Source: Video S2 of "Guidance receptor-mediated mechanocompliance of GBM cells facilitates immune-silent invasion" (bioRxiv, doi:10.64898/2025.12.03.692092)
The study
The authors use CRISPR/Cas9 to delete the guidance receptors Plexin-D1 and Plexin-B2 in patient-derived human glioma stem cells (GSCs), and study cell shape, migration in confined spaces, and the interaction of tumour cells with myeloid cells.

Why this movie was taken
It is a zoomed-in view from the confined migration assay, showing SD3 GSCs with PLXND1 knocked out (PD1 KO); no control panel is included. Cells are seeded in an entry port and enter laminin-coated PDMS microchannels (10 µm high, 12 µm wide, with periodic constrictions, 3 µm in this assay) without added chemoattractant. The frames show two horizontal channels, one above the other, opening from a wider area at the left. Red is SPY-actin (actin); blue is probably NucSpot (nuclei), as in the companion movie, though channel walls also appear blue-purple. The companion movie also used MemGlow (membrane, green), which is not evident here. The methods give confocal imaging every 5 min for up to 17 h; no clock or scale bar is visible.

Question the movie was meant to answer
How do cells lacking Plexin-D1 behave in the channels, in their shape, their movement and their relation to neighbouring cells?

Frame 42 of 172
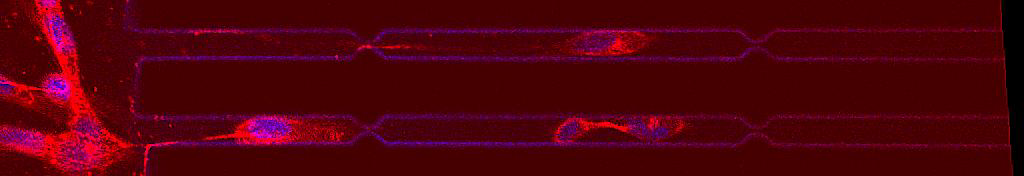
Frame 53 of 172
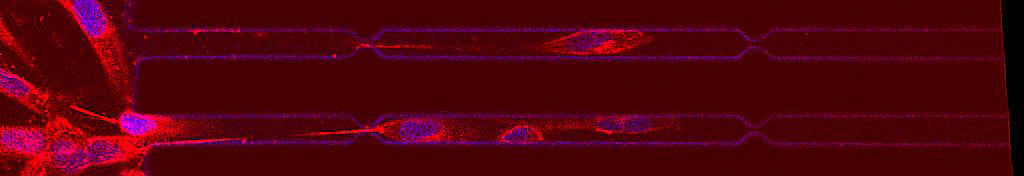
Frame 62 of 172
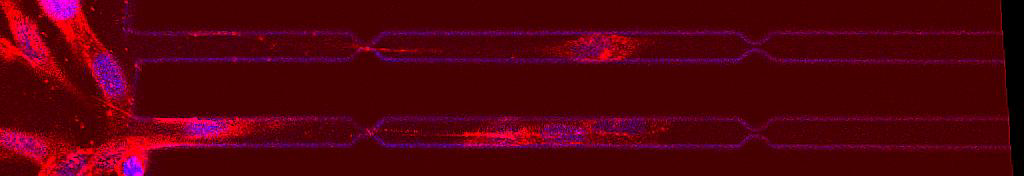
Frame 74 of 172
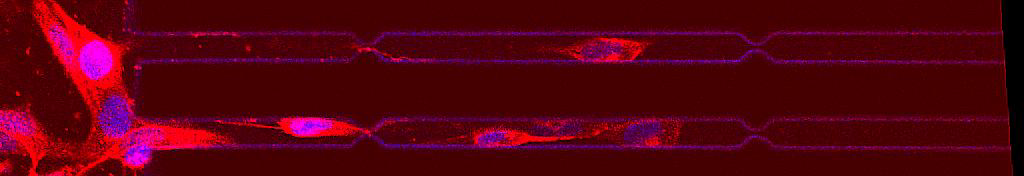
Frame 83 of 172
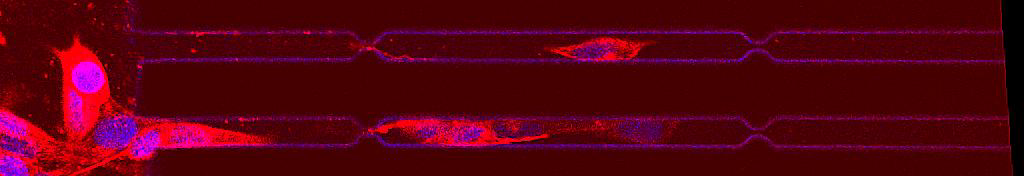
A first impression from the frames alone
Cells in two separate channels stop in a similar zone well short of the second constriction. Seen: the upper cell stops mid-segment around frame 36 and stays there about 9 h at 5 min per frame, with open channel ahead. In the lower channel, successive front cells (first follower, newcomer, final leading pair) also stop or drift back short of the second gap. Only the original leader came near it, then reversed without inserting its nucleus. Established: a nuclear barrier should stop cells with the nucleus pressed at the pore, as happens at the first constriction. Inference: this stop is not simple nuclear jamming. A distance-limited cue may fail, such as self-generated repulsion from the crowded port, a laminin or nutrient gradient along the channel, or loss of contact with the cell stream behind. Two channels only, no control here.

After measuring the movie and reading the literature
Cells stall before the next narrowing
In one experiment, 8 of 8 scored front tumour cells lacking Plexin-D1 stopped or turned back 14 to 70 µm before the next 3 µm gap, but 4 of 9 tracked control nuclei also paused for hours before or near that gap, so neither a special stopping distance nor an effect of the gene loss is shown.

Two limits come first. Genotype and crowding are confounded in Video S1, and a control measurement made on checking went against a knockout-only reading: 4 of 9 tracked control nuclei also stalled for 36-61 frames, at mean 9-34 µm from the second gap. No channel without gaps and no death marker exists here.

The stop itself is real. The upper nucleus arrives 58-64 µm short of the second throat, slips back, and holds 67 ± 3 µm short from frames 51 to 144 with open channel ahead. In the lower channel 4 of 4 successive front cells turn or stop 24-47 µm short. The two channels differ at the front: the lower leader reached 9 µm from the throat before retreating, while the upper cell's visible front stayed about 45 µm away.

Video S1 contains this field. Of 10 occupied knockout channels, 1 carried a clearly intact nucleus past the second gap. In the 8 channels scored, 8 of 8 front cells turned or stopped 14-70 µm short, spread as if at random within the distal half. By one stall measure, 6 of 9 knockout cells stalled for 33-79 frames, at mean 33-80 µm; 3 of 9 did not. Of the nuclei tracked, 1 of 9 knockout and 6 of 9 control crossed. The choice of nuclei was by hand, so the difference is a lead only.

A cue failing at a set distance from the port is weakly supported. Control fronts pass a similar distance in all 11 channels. In Video S6 a lone double-knockout cell crosses, others park elsewhere, and one control cell waits about six hours with its nucleus 32-43 µm short before crossing. The first reader was right that the stopped nuclei are not wedged in the pore; why they stop is untested.

Some stopped cells change shape. Five of 6 measured shortened; channel 7 did not. In 3 of 6 (channels 6, 8, 11) bodies separated and the remainder was moved on when followers arrived, which looks like pushing. Death is inferred from shape alone. Dye brightening is not used as evidence, because walls in empty channels brighten too.

The paper plots reduced forward movement and slower passage, and Fig. 2d already shows parked nuclei. Stop position and fate were not found in what was read. The nearest opened work shows protrusions probing and retracting at a constriction. What remains is a modest, single-experiment description of where these cells stop.

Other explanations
Contributions can overlap, so the figures need not add to one.

1. Front senses or probes the pore without nuclear entry (about 40% as a contributor). For: 2 KO cells (channel 4 front 8.8 µm from the throat; channel 12 nucleus 14 µm) and 1 S6 control cell that waits about 6 h with its nucleus about 32-43 µm short, front near the pore, then crosses. Against: channels 3 and 11 stop with fronts about 45 and 74 µm away. A thin actin-poor front cannot be excluded.

2. Distance-limited cue from the port, the first reader's main idea (about 10%). Against: control actin fronts pass C2, at a similar distance from the port (about 226 µm), in all 11 channels; KO channel 10 crosses; a lone S6 double-KO cell crosses after about 1 h, and others park just past C1 or in segment three. Port and pore distance co-vary in the KO field, so it is not excluded there.

3. Loss of contact with followers, or crowding (about 30% as a contributor). For: control ports and channels are packed, KO sparse. Against: a follower's arrival did not advance the live-looking channel 3 cell; forward steps in 6, 8 and 11 involve compact bodies, which looks like pushing. Channel 5 moved on after a second contact. Not separable from genotype.

4. Tail caught at C1 (about 10%). For: upper cell had a long tail at frames 24-40 and slipped back about 17 µm. Against: the tail had retracted by about frames 46-50 yet the cell stayed; cells 5, 6 and 8 show no tail.

5. Phototoxicity or dye stress (about 20% for the rounding). Untested; control leader 6 also became compact.

6. Mitosis: unlikely for 6, 8 and 11, as two spreading daughters were not seen.

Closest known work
Nearest opened: PMC11338266 (passages). Single MDA-MB-231 cells at a constricting channel repeatedly send protrusions, some retract, and cells slow on entry. Same: hesitation before nuclear transit. Differs: short hydrogel cavities, no plexin loss, no arrest tens of µm away. What is left as new is only the stop positions in this one PD1 KO field and the compaction of some stopped cells.

PMC10427377 (passages): prolonged tight vertical confinement kills some cell types through nuclear rupture and p53. Same: death while confined. Differs: tighter channels, days, no glioma.

PMC12410839 (passages): leaders detach from a stream in channels. Differs: serum gradient, detached cells move fast.

PMC13117676 (passages): leader-follower coupling in one-cell-wide channels. Differs: branch choice.

PMC7846610 (abstract opening in search results only): Plexin-B2 in GBM invasion. The authors' Plexin-B2 channel study (their ref. 22) was not found by search and not read, so it may already hold similar data.

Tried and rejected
Rise of nuclear dye as a sign of condensation: withdrawn. Wall blue in two empty KO channels rises from about 5 to 124-133 over the movie, so brightening is at least partly general. Knockout-only stopping: rejected by the control stalls. Fixed stopping line: rejected. Synchronous device-wide event: rejected, stops range from 2.3 to 10.7 h. Tether as a lasting anchor: rejected for the upper cell.

Method limits: the automatic tracker jumped in 4c, 9, 10 and 12; 4c, 10 and 12 were redone with hand anchors, 9 was not scored. The front-edge threshold catches walls and debris in several S1 channels and debris or noise in S6; used only where kymographs agree. Body length in channels 6, 8 and 7 is affected by attached bodies or neighbours late on. A check used hand anchors for all nuclei.

